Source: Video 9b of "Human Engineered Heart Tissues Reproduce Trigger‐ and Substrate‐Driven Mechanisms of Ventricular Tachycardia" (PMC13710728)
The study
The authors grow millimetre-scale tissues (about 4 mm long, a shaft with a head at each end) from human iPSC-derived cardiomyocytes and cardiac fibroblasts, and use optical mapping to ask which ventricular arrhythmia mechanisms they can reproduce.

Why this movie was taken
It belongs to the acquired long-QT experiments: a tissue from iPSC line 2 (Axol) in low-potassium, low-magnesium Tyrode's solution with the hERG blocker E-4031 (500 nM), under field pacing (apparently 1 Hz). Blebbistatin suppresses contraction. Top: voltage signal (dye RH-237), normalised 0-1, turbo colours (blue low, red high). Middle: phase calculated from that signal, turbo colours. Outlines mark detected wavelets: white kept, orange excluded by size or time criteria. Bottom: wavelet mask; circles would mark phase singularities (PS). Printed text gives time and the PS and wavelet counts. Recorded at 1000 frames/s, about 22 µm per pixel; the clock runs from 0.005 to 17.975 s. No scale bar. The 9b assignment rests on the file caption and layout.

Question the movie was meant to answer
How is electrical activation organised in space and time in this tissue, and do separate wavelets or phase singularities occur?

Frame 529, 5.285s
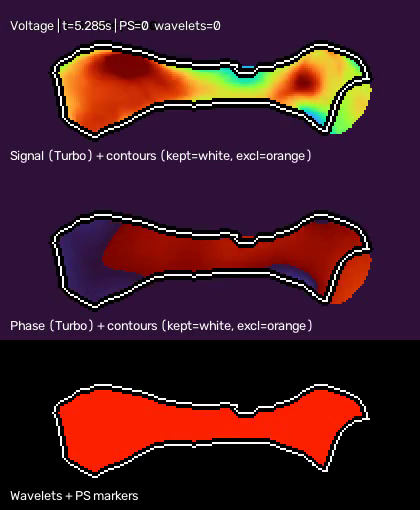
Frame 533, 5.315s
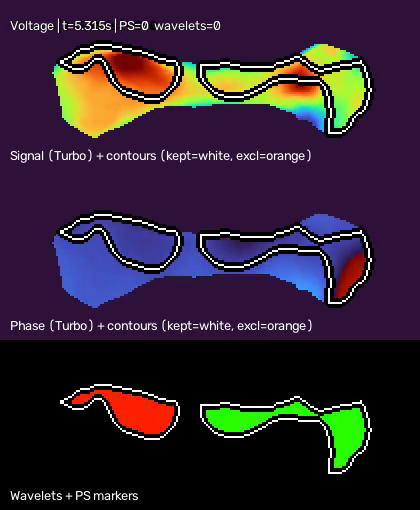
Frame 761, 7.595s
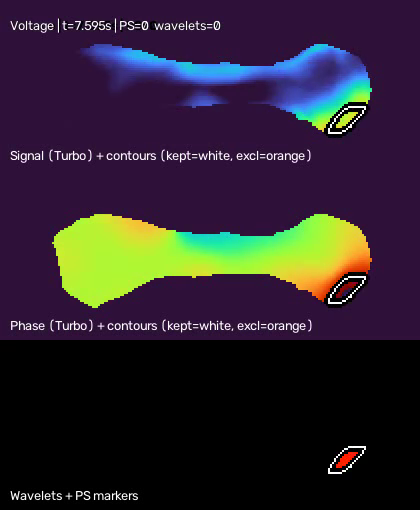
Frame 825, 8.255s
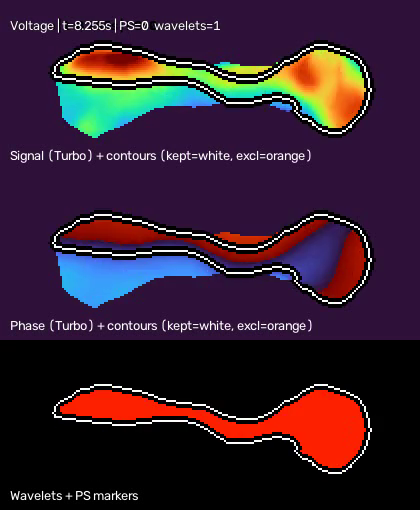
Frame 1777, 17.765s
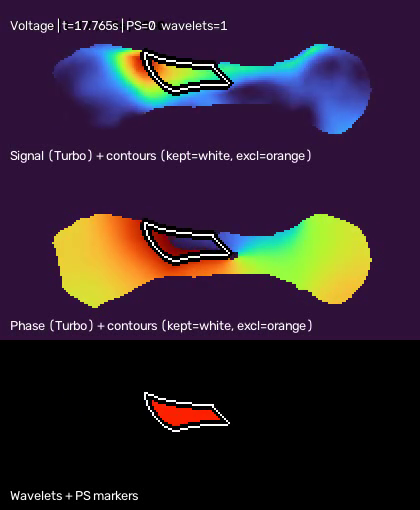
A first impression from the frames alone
Phases repeatedly converge in the shaft, but no singularity is counted there. Widely different phases meet at one small point in the shaft or at its edge at 3.605, 4.625, 5.135, 6.665, 7.175, 17.765 and 17.975 s, often at the tip of a wavelet. None of these points carries a singularity marker, even when markers sit elsewhere in the same frame. The notes discuss this only for the last half second. A recurrent pivot at this edge would mean waves often turn or break in the shaft, with their core touching the boundary where a closed-loop phase test cannot be completed. Shaft-based re-entry would then be undercounted. That the detector excludes edge or short-lived points is inference.

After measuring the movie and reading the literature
Waves sometimes make a U-turn inside the shaft
In one drug-treated heart tissue, some extra beats run one way along one side of the 0.5-mm shaft and return along the other side, and the authors' software marks some of these turns but not others, probably because most are brief rather than because they touch the edge.

First, what is missing or went against the finding: raw voltage and the main figures could not be opened, no singularity track completes a full rotation by ring phase, and none of three other movies shows lasting shaft singularities.

The first reader saw phases meeting in the shaft without markers and proposed a pivot on the shaft edge, where the detector is blind. In six of seven cited frames there is an unmarked closed-loop singularity, but it lies inside the shaft. Singularities avoid the edge. Nor is the shaft uncounted: 151 of 460 markers lie there, many in a stretch the reader had not seen.

Shaft singularities are over twice as dense per area as in the heads. Most are brief: median 90 ms, 8 of 66 tracks reach 200 ms. The paper requires 200 ms, half a rotation and manual review, which probably explains most missing markers in shaft and heads alike. Four of eight longer shaft tracks are still unmarked, against none of thirteen in the heads; one of these, at 3.5 s, I cannot explain.

Upstroke times show what the wave does. In the 13.6 s episode, which is marked, activation runs leftward along the upper shaft, reaches its left end, returns rightward along the lower shaft, and reaches the upper shaft again after about 0.42 s. The 6.6 s episode, unmarked at that site, shows a similar return. At 17.6 s the same first lap is seen, unmarked, and the recording ends. At 4.6 s the upper side fires almost together, so no leftward limb is shown. A strict U-turn criterion is met in 3 of 16 cycles and in none of three control windows of equal length. Between the limbs lies a transverse delay of 0.12-0.45 s. I infer a line of slow conduction or block there; its cause is untested, and the second upper pass could be a fresh beat from the right. The briefest points may be block lines without rotation, as in rabbit tachycardia, where singularities sit on such lines (PMC8494009).

The paper reports brief rotors, head/neck enrichment and conservative criteria. In the text I read it does not describe turning within the shaft, and it says rotors are confined to head/neck heterogeneities. Supplementary Figures 7 and 8 do not show this recording. What remains new is small and from one tissue: a U-turn, occasionally perhaps a full circuit, inside a 0.5-mm shaft, marked inconsistently. Original voltage and calcium data at full rate would decide it.

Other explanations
1) Core on the boundary (first reader). Against: loops close inside the mask at 6 of 7 points, and density falls towards the edge. May hold at 5.135 s. About 5%.
2) Conduction-block line or two separate wavefronts, without re-entry. For: loop times form plateaus with jumps of 0.15-0.21 s; amplitude at shaft points is 0.08 versus 0.23; the 4.6 s episode lacks a leftward limb; the second upper pass at 6 and 13 s could be a new beat from the right head; ordered loops also appear in the left head in 3 of 17 cycles. Against: both limbs conduct in opposite order at 13.6 and 17.6 s. About 50% for the short tracks and 25-30% for the named episodes.
3) Displayed phase differs from marker phase. For: supplement gives sigma 2 for singularities, sigma 4 for wavelets; 53% of markers have a displayed singularity within 15 px. Against: displayed phase fits 0.8-s-detrended voltage best (coherence 0.95), and recalculated phase finds 385/460 markers. Contributes to the mismatch, about 50%.
4) Marker delay or flip: rejected, best match at zero lag and no flip.
5) Colour or contour artefact: voltage-derived phase finds points near five of the cited times; control movie has none. About 5%.

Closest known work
PMC8494009 (opened, passages), nearest: in rabbit VT nearly all singularities lie on conduction-block lines that outlive them; a wave can turn around the line's ends. Same kind of core; differs in being whole hearts. New here is only the setting: a roughly 0.5-mm-wide human engineered shaft.
PMC13705599 (opened, passages): standard phase mapping gives false positives and negatives near block and boundaries. Same counting problem; boundary is not the cause here.
PMC9486478 (opened, a check, search words not found; title and abstract opening only): sampling bias in singularity lifetimes.
PMC7386053 (not opened, abstract opening): detection algorithms differ.
PMC13710728 (source, opened): head/neck rotors and the filters.

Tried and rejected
Marker lag or flips: none. Edge clustering: rejected. One preferred x within the shaft: p 0.27. Phase slips along top and bottom borders: undefined values, not used; crossing direction mixed. My first claim of 6 of 17 ordered loops versus 0 of 17 paced windows used unequal windows; with equal windows and strict order it is 5 of 17 for the original start time, 0 to 6 depending on start. Angle shuffling gives 0.006 expected, but it destroys spatial smoothness, so it is a weak null. At x 165-215 the few ordered loops run the opposite way (0-2 of 17), so one handedness does not hold for the whole shaft. Locking of singularity counts to the one-second cycle: fewest near 0.3-0.4 s, no formal test.

